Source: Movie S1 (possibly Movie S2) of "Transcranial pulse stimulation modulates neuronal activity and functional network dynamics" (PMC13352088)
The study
The authors apply TPS, ultrashort (about 3 µs) pressure pulses from a clinical handpiece, to the heads of mice, and study brain activity with fluorescence calcium imaging, c-Fos staining and resting-state fMRI.

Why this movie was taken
It is one of the wide-field epifluorescence recordings of the brain of an isoflurane-anaesthetised mouse, taken through a fiberscope (488 nm excitation, 20 frames per second, about 40 µm pixels). Mice either expressed the calcium indicator GCaMP in neurons (brighter when calcium rises) or were GCaMP-negative controls; which one this is remains unsure. Single panel; black-red-yellow-white display, apparently fluorescence intensity. In the protocol, a baseline is followed by three bursts of 100 pulses at 4 Hz (about 25 s each; low, low, then high energy), separated by 1-min intervals. No clock, scale bar or burst marker is visible in the two frames seen; the movie's playback timing is not stated.

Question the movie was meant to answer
Does the fluorescence signal change during the recording, and if so when, where and how?

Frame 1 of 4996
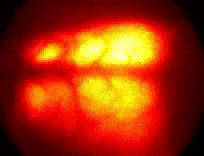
The dorsal brain of an anaesthetised mouse is being filmed, probably as two hemispheres separated by the dim midline strip, where blood in the sagittal sinus would absorb light. Narrower dim gaps divide each side into patches, perhaps along vessels or sutures; I can't tell which end is rostral. At about 40 µm per pixel, with scatter, each point pools many cells and their processes.

If the mouse expresses GCaMP, spiking opens voltage-gated calcium channels, calcium binds the sensor and fluorescence rises, then decays over hundreds of milliseconds or longer as pumps clear it. In a GCaMP-negative mouse, the light would be mostly autofluorescence, including mitochondrial flavoproteins, and changes could reflect metabolism, blood volume or movement. Isoflurane strengthens GABA-A inhibition and opens potassium leak channels, so cortex typically falls into slow, synchronous activity.

The experiment asks whether pressure pulses excite this damped network, perhaps through mechanosensitive channels or membrane deformation, or indirectly through sensory pathways.

This frame is presumably baseline. One hemisphere is brighter, most strongly in its two larger patches, but a single intensity image cannot equate brightness with activity: uneven illumination, expression, tissue thickness or head tilt would look the same. It serves as the reference for later change.

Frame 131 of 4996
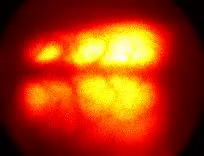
Both hemispheres become brighter together late in this interval, after holding nearly steady with only small fluctuations. The whole field gains about 4%, but unevenly: the large patches gain most toward the end of the brain away from the small patches, by about 7% in the dimmer hemisphere. In the brighter hemisphere, the large patch nearer the small ones gains only about half as much as its equally bright neighbour. The outlines of the tissue stay put, so movement is an unlikely cause.

If each movie frame is one camera frame, the rise took about a second or less, at about 6 s into the recording, which probably still belongs to the baseline. In a GCaMP mouse, this would fit a spontaneous burst: under isoflurane, cortical networks can switch from silence to synchronous firing, and thalamic and callosal connections recruit both sides. Calcium entering many neurons would then raise the pooled signal. The speed fits calcium better than a slow metabolic or blood-volume change, and a lamp fluctuation should lift equally bright tissue equally, which does not happen here. Repeated, decaying events would strengthen the burst reading; nothing here ties this one to a pulse.

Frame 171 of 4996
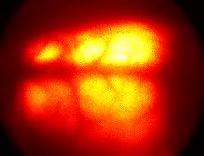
The rise climbs slightly further to a peak near 6.8 s, about 5% above rest, then reverses: both hemispheres dim together, most visibly in the two large patches of the dimmer hemisphere, where the narrow dark gap between them stands out again. The brightest hemisphere fades too, though less obviously. If playback matches the camera rate, most of the loss takes less than about half a second, and the signal then stays near the resting level for about a second. The whole event lasts little more than a second.

In a GCaMP mouse, this would fit the end of a network burst. Neurons fall silent together, probably through potassium currents and inhibition; pumps and exchangers then clear calcium, and the sensor releases its bound calcium. The rapid return makes slow metabolic or blood-volume change less likely, and the tissue outlines again argue against movement. The gain stays uneven between equally bright patches up to the peak, so a change in lamp output is a poor explanation. One transient alone cannot identify the mouse as GCaMP-positive.

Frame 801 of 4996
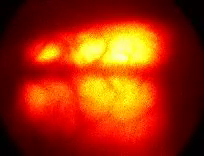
The brain fires two more brief bilateral transients in this interval, near 27.5 and 37.4 s at camera-rate playback, on an otherwise almost steady background. Each lifts the whole field by about 5–6% and is gone again within a second. The second is the stronger, lifting the far end of the dimmer hemisphere's large pair by about 10%, and a smaller rise follows it about a second later. Patches on both sides rise together while the tissue borders stay put.

In a GCaMP mouse, these would be short network bursts: a fast volley of calcium entry in many neurons, then clearance, with the cortex silent for many seconds in between. The second recruits tissue in nearly the same pattern as the first transient at 6 s, which suits a recurring network state better than a fluctuating lamp.

Between bursts, the resting level drifts down by only about 1%, which slight bleaching or slowly changing blood absorption could explain, and no lasting rise remains. Without a pulse marker I can't tell whether this is still baseline. If it is, these bursts arise without stimulation.

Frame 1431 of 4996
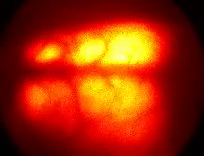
Both hemispheres brighten together in a cluster of transients from about 60 to 63.5 s at camera-rate playback, and once more near 69 s. The first peak reaches about 5–6% over the whole field, and close to 10% at the far end of the dimmer hemisphere's large pair, and it holds for about a second. Smaller peaks follow before the signal returns to rest, and the 69 s event is over within a second. Tissue borders stay put.

In a GCaMP mouse, this would fit a run of network bursts, in which the cortex falls silent and then fires again before settling. The cluster recruits the same tissue pattern as the earlier isolated bursts; a lamp fault would not favour particular patches among equally bright ones.

The resting level then steps down by about 2–3% around 64–71 s. Reduced background firing, more blood absorption after the burst cluster, or slight bleaching could each do this. I see no sustained rise. If trains begin after about a minute of baseline, the cluster could be a response to train onset, perhaps through hearing or touch, since isoflurane-anaesthetised mice can answer sounds with cortical bursts (PMC3504086). The bursts before it show that no pulse is required.

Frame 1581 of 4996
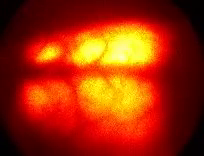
Both hemispheres show one weak transient in this interval, near 73.4 s at camera-rate playback, and otherwise hold a steady level. The whole field gains only about 3%, but the far end of the dimmer hemisphere's large pair gains about 7%, and the signal is back at rest within about a second.

In a GCaMP mouse, this would fit a smaller network burst that recruits fewer neurons, or recruits them for less time, and is strongest in the same tissue that led the larger bursts. For the rest of the interval, neuronal calcium stays near rest as isoflurane's inhibition and potassium leak keep cells below threshold. A uniform lamp change would not favour one region this way.

The dimming noted last time does not progress here, so it gives little support for continuing bleaching or accumulating blood. If pulses were being delivered now, they produced no sustained response, but nothing shows that a pulse train was under way.

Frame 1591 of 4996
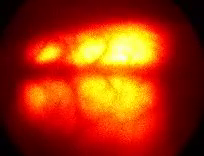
Both hemispheres brighten together again, within about 0.5 s if playback matches the camera rate, ending near 79.5 s. The gain is about 5% over the whole field. This time the small patches gain about as much in proportion as the dimmer hemisphere's large pair, roughly 7–8%, so this event recruits the brain more broadly than the earlier ones. The tissue borders and the dark gaps between patches stay in place, so movement is unlikely.

In a GCaMP mouse, this would probably be the start of another synchronous network burst, as calcium enters many neurons on both sides. The rise is faster than most metabolic or blood-volume changes. The clear bilateral rises so far fall near 6, 27, 37, 60, 69, 73 and 79.5 s, an uneven spacing that suits irregular bursting under isoflurane.

If the film covers the whole protocol at camera rate, with one-minute pauses between trains, the baseline lasts at most about 55 s. This rise could then fall during or after the first pulse burst, but nothing here links it to a pulse.

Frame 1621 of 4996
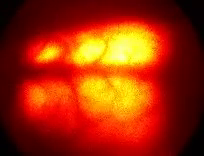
Both hemispheres hold their raised fluorescence for about a second, then dim together, losing most of the gain within the last half second, near 81 s at camera-rate playback. The loss is clearest in the dimmer hemisphere's large pair, and the brightest core across the midline shrinks too, while the tissue borders stay put.

This repeats the first transient's course of quick rise, short hold and quick fall. In a GCaMP mouse, it would fit neurons that keep firing together for about a second, with calcium entry roughly matching removal, then fall silent so that clearance wins. A single brief volley would more likely peak and decay at once. A step in lamp output would also give a plateau, but it would not raise some patches twice as much as others, as happens here.

The event is far shorter than a 25 s pulse train, so it is not a response sustained through one. A brief response within a train remains possible, but spontaneous bursting explains it equally well. The moments compared are half a second apart, too coarse to reveal any 4 Hz following.

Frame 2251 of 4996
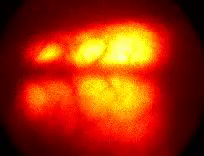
Both hemispheres keep a steady fluorescence after the last transient, with no lasting rise or fall beyond ordinary flicker in the large or small patches. At camera-rate playback this covers about 31 s, ending near 112 s.

In a GCaMP mouse, this would mean that the cortex returns to its resting calcium level after a burst and stays near it on average. The stable level also gives no sign of prolonged depolarisation, spreading depression or a lasting change in blood absorption, though stable autofluorescence in a control would look the same. The moments compared are about 5 s apart, so bursts of one or two seconds could be missed.

If the film holds the whole protocol at camera rate, with 1-min pauses between trains, the first low-energy train would have ended by about 80 s. The steady level would then argue against a strong, lasting after-effect, but the unmarked pulse timing leaves this tentative.

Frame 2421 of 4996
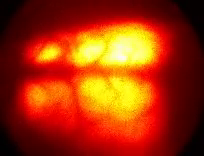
Both hemispheres brighten together again at the end of this interval, after holding near their resting level. If playback matches the camera rate, the rise starts near 120.2 s and takes about a second, reaching about 5% over the whole field. The far end of the dimmer hemisphere's large pair gains most, close to 8%, the bright core across the midline expands, and the smaller patches gain about 5%, while the tissue borders stay put.

In a GCaMP mouse, this would probably be another synchronous burst, with calcium entering neurons on both sides as the network escapes isoflurane's inhibition. The same tissue is recruited as in the earlier bursts, which suits a recurring network state more than a new local focus under the handpiece, or a lamp change that lifts everything equally.

The cortex had been quiet for almost 40 s, and this burst begins about 60 s after the cluster that began near 60 s. If trains start every minute, it could mark the onset of the second low-energy train, either directly or through the pulse sound or skin sensation. Its resemblance to the rise at 6 s, presumably baseline, weakens any claim that a pulse caused it.

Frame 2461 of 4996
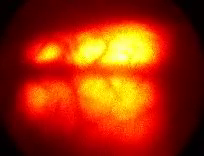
Both hemispheres lose the raised fluorescence together. It dips by about 2%, recovers fully about a second after the interval starts, then drops, mostly within half a second at camera-rate playback, and stays lower to the end, near 123 s. The loss is clearest in the dimmer hemisphere's large pair, where the dark gap reappears, and the brightest core across the midline also shrinks, while the tissue borders stay put.

In a GCaMP mouse, this would fit a burst ending as neurons fall silent together and calcium is pumped out. The dip and recovery are about three times the ordinary flicker, so firing probably slackened and was then renewed before stopping, perhaps as two overlapping volleys. The double peak recalls the cluster of bursts near 60 s.

The whole event lasts only about two seconds. That repeatability suits a self-limiting network event better than a response held through a 25 s train, but it doesn't exclude a brief pulse effect, such as a response to the onset of a train.

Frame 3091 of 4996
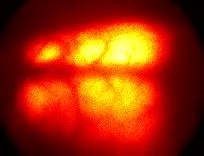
Both hemispheres stay near their lower fluorescence level after the last burst, apart from one weak transient near 137 s at camera-rate playback. The whole field then gains about 3%, and the far end of the dimmer hemisphere's large pair about 5%, for less than a second. There is no sustained rise or fall.

In a GCaMP mouse, this would mean that the cortex returns to the same average calcium level after each burst, with entry and removal in balance. The single weak transient, in roughly the same tissue as the stronger ones, would be a small network burst that recruits fewer neurons. The recovery suggests that the bursts leave no prolonged depolarisation or calcium overload.

If trains begin every minute, near 60 and 120 s, most of the second low-energy train falls inside this interval. It would then have raised no sustained signal beyond the burst near its start and this weak one. Nothing in the frames marks the pulses, so the steady level can't yet be read as a failure to respond.

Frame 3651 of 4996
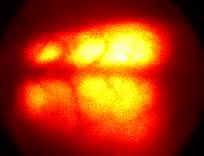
The brain stays quiet for most of this interval, then brightens twice in quick succession. At camera-rate playback, a brief bilateral rise begins near 180.5 s, reaches about 6% at 181 s and is almost gone by 182 s. Its pattern matches the earlier bursts, strongest at the far end of the large pairs. A second rise starts at once and by the end of the interval has lifted every patch, with small patches gaining as much in proportion as large ones and the midline strip most of all, near 10%. Tissue borders stay put.

In a GCaMP mouse, the first rise would be another network burst, with neurons recruited on both sides and then falling silent. The second spreads its gain differently, so it is probably more than a longer version of the same burst.

The brief rise comes about 60 s after the one at 120 s, which came 60 s after the cluster at 60 s, and it follows more than 40 s without a burst. If trains start every minute, it could mark the onset of the high-energy train. The bursts near 6, 27 and 37 s would still need a spontaneous origin.

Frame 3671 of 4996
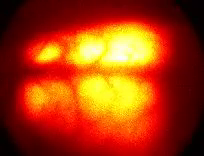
Both hemispheres keep brightening steeply over this interval, about 1 s at camera-rate playback, ending near 183.5 s. The whole field gains roughly another 5%, so it now stands more than 10% above rest, about twice the height of the brief bursts. The brightest cores in one hemisphere's large pair expand and the smaller patches rise as strongly in proportion. The tissue borders stay put, and both sides rise within about a second of each other.

In a GCaMP mouse, this would fit widespread firing in which calcium entry outpaces removal, with slow sensor unbinding helping the signal to build. The near-simultaneous start on both sides argues against a slow wave creeping across cortex, since spreading depolarisation travels at only 2–6 mm per minute (PMC9714680).

The rise has already passed the level at which the earlier bursts levelled off, so this is a different kind of event. A response to high-energy pulses is possible. Reduced blood absorption or metabolic autofluorescence could contribute, though they would have to change quickly.

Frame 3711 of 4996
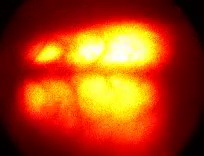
Both hemispheres continue to brighten, more slowly now, gaining about another 5% by 185.5 s at camera-rate playback. The cores of the brighter hemisphere's large pair grow, and the opposite pair fills in across its narrow gap. The dimmer hemisphere's smaller patches rise most among the patches, to about 20% above rest, while the brightest large patch reaches about 12% and the midline strip about 23%. The sharp-edged dim notch beside the small patches is probably image compression, not local silencing.

The climb has now lasted more than 3 s, and its pattern no longer favours the far end of the large pairs as the brief bursts did. In a GCaMP mouse, prolonged firing across a wider territory could admit calcium before the previous load is cleared, building the signal up. The strong gain along the midline, over the sinus, would also fit less light being absorbed by blood, and mitochondrial flavoprotein could add to it. A lamp change alone would not lift tissues this unequally.

A response to high-energy pulses is possible if their train began near 180 s, but no pulse marker shows it. Lighter anaesthesia could also prolong firing.

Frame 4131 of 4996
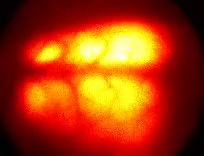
Both hemispheres climb to a peak of about 21% above rest near 190 s at camera-rate playback, hold it for a few seconds, then dim by nearly 1% per second until about 204 s. Two brief jumps, near 191 and 194 s, ride on the peak. The gain is greatest along the midline strip, about 30%, and in the dimmer hemisphere's smaller patches, about 25%; it is smallest in the brightest large patch, about 14%. Tissue borders stay put.

This swell is several times larger and longer than the brief bursts and has a different map, so it is probably not just a longer burst. In a GCaMP mouse, widespread firing could keep calcium high, with single bursts adding the jumps on top, and entry could then weaken through adaptation, synaptic depression or inhibition as pumps clear the load. The strong midline gain leaves room for reduced blood absorption, and flavoprotein fluorescence could add. A change of lamp alone would not give this map.

If trains start every minute, the events near 60, 120 and 181 s would mark their onsets, with the high-energy one followed by the swell. The signal then turns down before such a 25 s train would end.

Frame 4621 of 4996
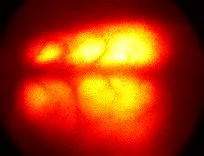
Both hemispheres stop dimming for a while: from about 205 to 218 s at camera-rate playback, the signal stays on a shoulder about 11% above rest, then resumes a slower decline of about 0.45% per second, reaching about 5% by 231 s. Two brief bilateral transients, near 215 and 219 s, each add 3–4% for less than a second. The dimmer hemisphere's smaller patches follow the same course, and the tissue borders stay put.

In a GCaMP mouse, the brief transients would be network bursts riding on a raised background, so the cortex can still fire synchronously and then fall silent. The shoulder is too long to be calcium clearance after one burst. It would need average firing, blood absorption or flavoprotein fluorescence to settle for over ten seconds at an intermediate level before relaxing again. Two overlapping processes, such as a fast neuronal part and a slower vascular or metabolic part, are one possibility.

If the high-energy train began near 180 s, it would have ended near 205 s, about when the shoulder starts. The dimming began well before that, so the signal does not simply follow pulse delivery, although a delayed vascular response remains possible.

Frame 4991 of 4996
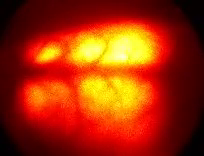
Both hemispheres finish the slow dimming near 238 s at camera-rate playback and then stay level, about 1% above their pre-swell brightness, to 249.5 s. The recovery is uneven: the brighter hemisphere's small patch remains about 3% above its earlier level, the largest patches are back at theirs, and the lateral margin of the dimmer hemisphere ends about 3% below. No further burst appears, and the tissue borders stay put.

In a GCaMP mouse, this would fit average firing settling at a quieter level under isoflurane, with calcium entry again matched by removal. The uneven end state suggests that blood absorption, metabolism or background activity has not returned to exactly its earlier balance everywhere. Steady bleaching would probably have continued to dim the tissue.

Over the whole film, the signal changes in many brief bilateral bursts and one slow swell of about 21%, from about 182 s. The swell could be a response to high-energy pulses, because it follows the third of three events about 60 s apart. Without pulse markers, and with similar bursts at 6, 27 and 37 s, the film alone cannot separate it from spontaneous activity or blood-flow change.

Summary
In this isoflurane-anaesthetised mouse, each patch of dorsal brain pools light from many cells. If the neurons carry GCaMP, synchronous firing admits calcium and brightens the patch, and pumps then restore rest; in a control, the light would be mainly autofluorescence. Blood absorption modulates either signal.

Times assume camera-rate playback. Both hemispheres brightened together in brief bursts of about 3–7% near 6, 27, 37, 60–63, 69, 73, 80, 120, 137 and 181 s, and again on top of or after the swell's peak near 191, 194, 215 and 219 s. Each lasted from less than a second to about two seconds, and the 60 s event was a cluster. The gain was uneven, strongest at the far end of the large pairs, and recurred in a similar pattern, so a lamp fluctuation is a poor explanation; the tissue did not move. That course fits self-limiting network bursts. From about 182 s a much larger swell followed: about 21% at 190 s, a fall to a shoulder near 11% from about 205 to 218 s, then a slow return by about 238 s. It began within about a second across both sides, unlike a slowly spreading wave.

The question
The fluorescence does change, on both sides together. Brief rises appear at frames 118–145, 550, 748, 1207–1270, 1378, 1468, 1594–1612, 2404–2449, 2746 and 3610–3628, and later at 3826, 3880, 4303 and 4384. The swell runs from about 3646, peaks near 3800 and has levelled off by about 4760. It has a different map from the bursts: greatest along the midline and in the dimmer hemisphere's small patches, smallest in the brightest patch.

How the changes arise is not settled. The movie shows neither pulse times nor GCaMP status. Another recording of the study, dim and noisy, shows only flashes of illumination and no rise after 180 s, as a control might. Two others show repeated brief bursts and also brighten from about 180–184 s, which favours a common stimulus near that time. The burst activity makes a GCaMP mouse likely here, but this is inference.

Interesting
1. The longer bursts have a plateau and an abrupt end, and several have more than one peak. This could be cortical up-states ending through potassium currents and inhibition. In rats, isoflurane bursts sweep both hemispheres within about 100 ms (PMC7835516), too fast to resolve here. I am fairly confident they are brain activity, less in the mechanism. Simultaneous electrical recording would test it.

2. The swell's map is unrelated to that of the bursts, so it is probably a different process, or the same one plus a vascular or flavoprotein part. The midline gain suggests reduced blood absorption, but this is a guess. Haemoglobin-corrected imaging in GCaMP and control mice, with sham pulses, would separate these.

3. The events near 60, 120 and 181 s begin almost exactly a minute apart, the last two after about 40 s without a burst. If trains start every minute, these could be onset responses, with only the high-energy train followed by a swell. My confidence is moderate. They need not be direct effects on neurons: sounds can trigger cortical bursts under isoflurane (PMC3504086), and ultrasound can excite the mouse brain through hearing (PMC10690554). Logged pulse times, randomised trains and deafened mice would test it.

4. In those two other recordings, a very bright front later spreads from one hemisphere's side. Here none appears. Intense focused ultrasound can damage tissue and cause spreading depolarisation (PMC10690554), so those fronts might reflect that, while this swell, bilateral and reversible, does not look like it.

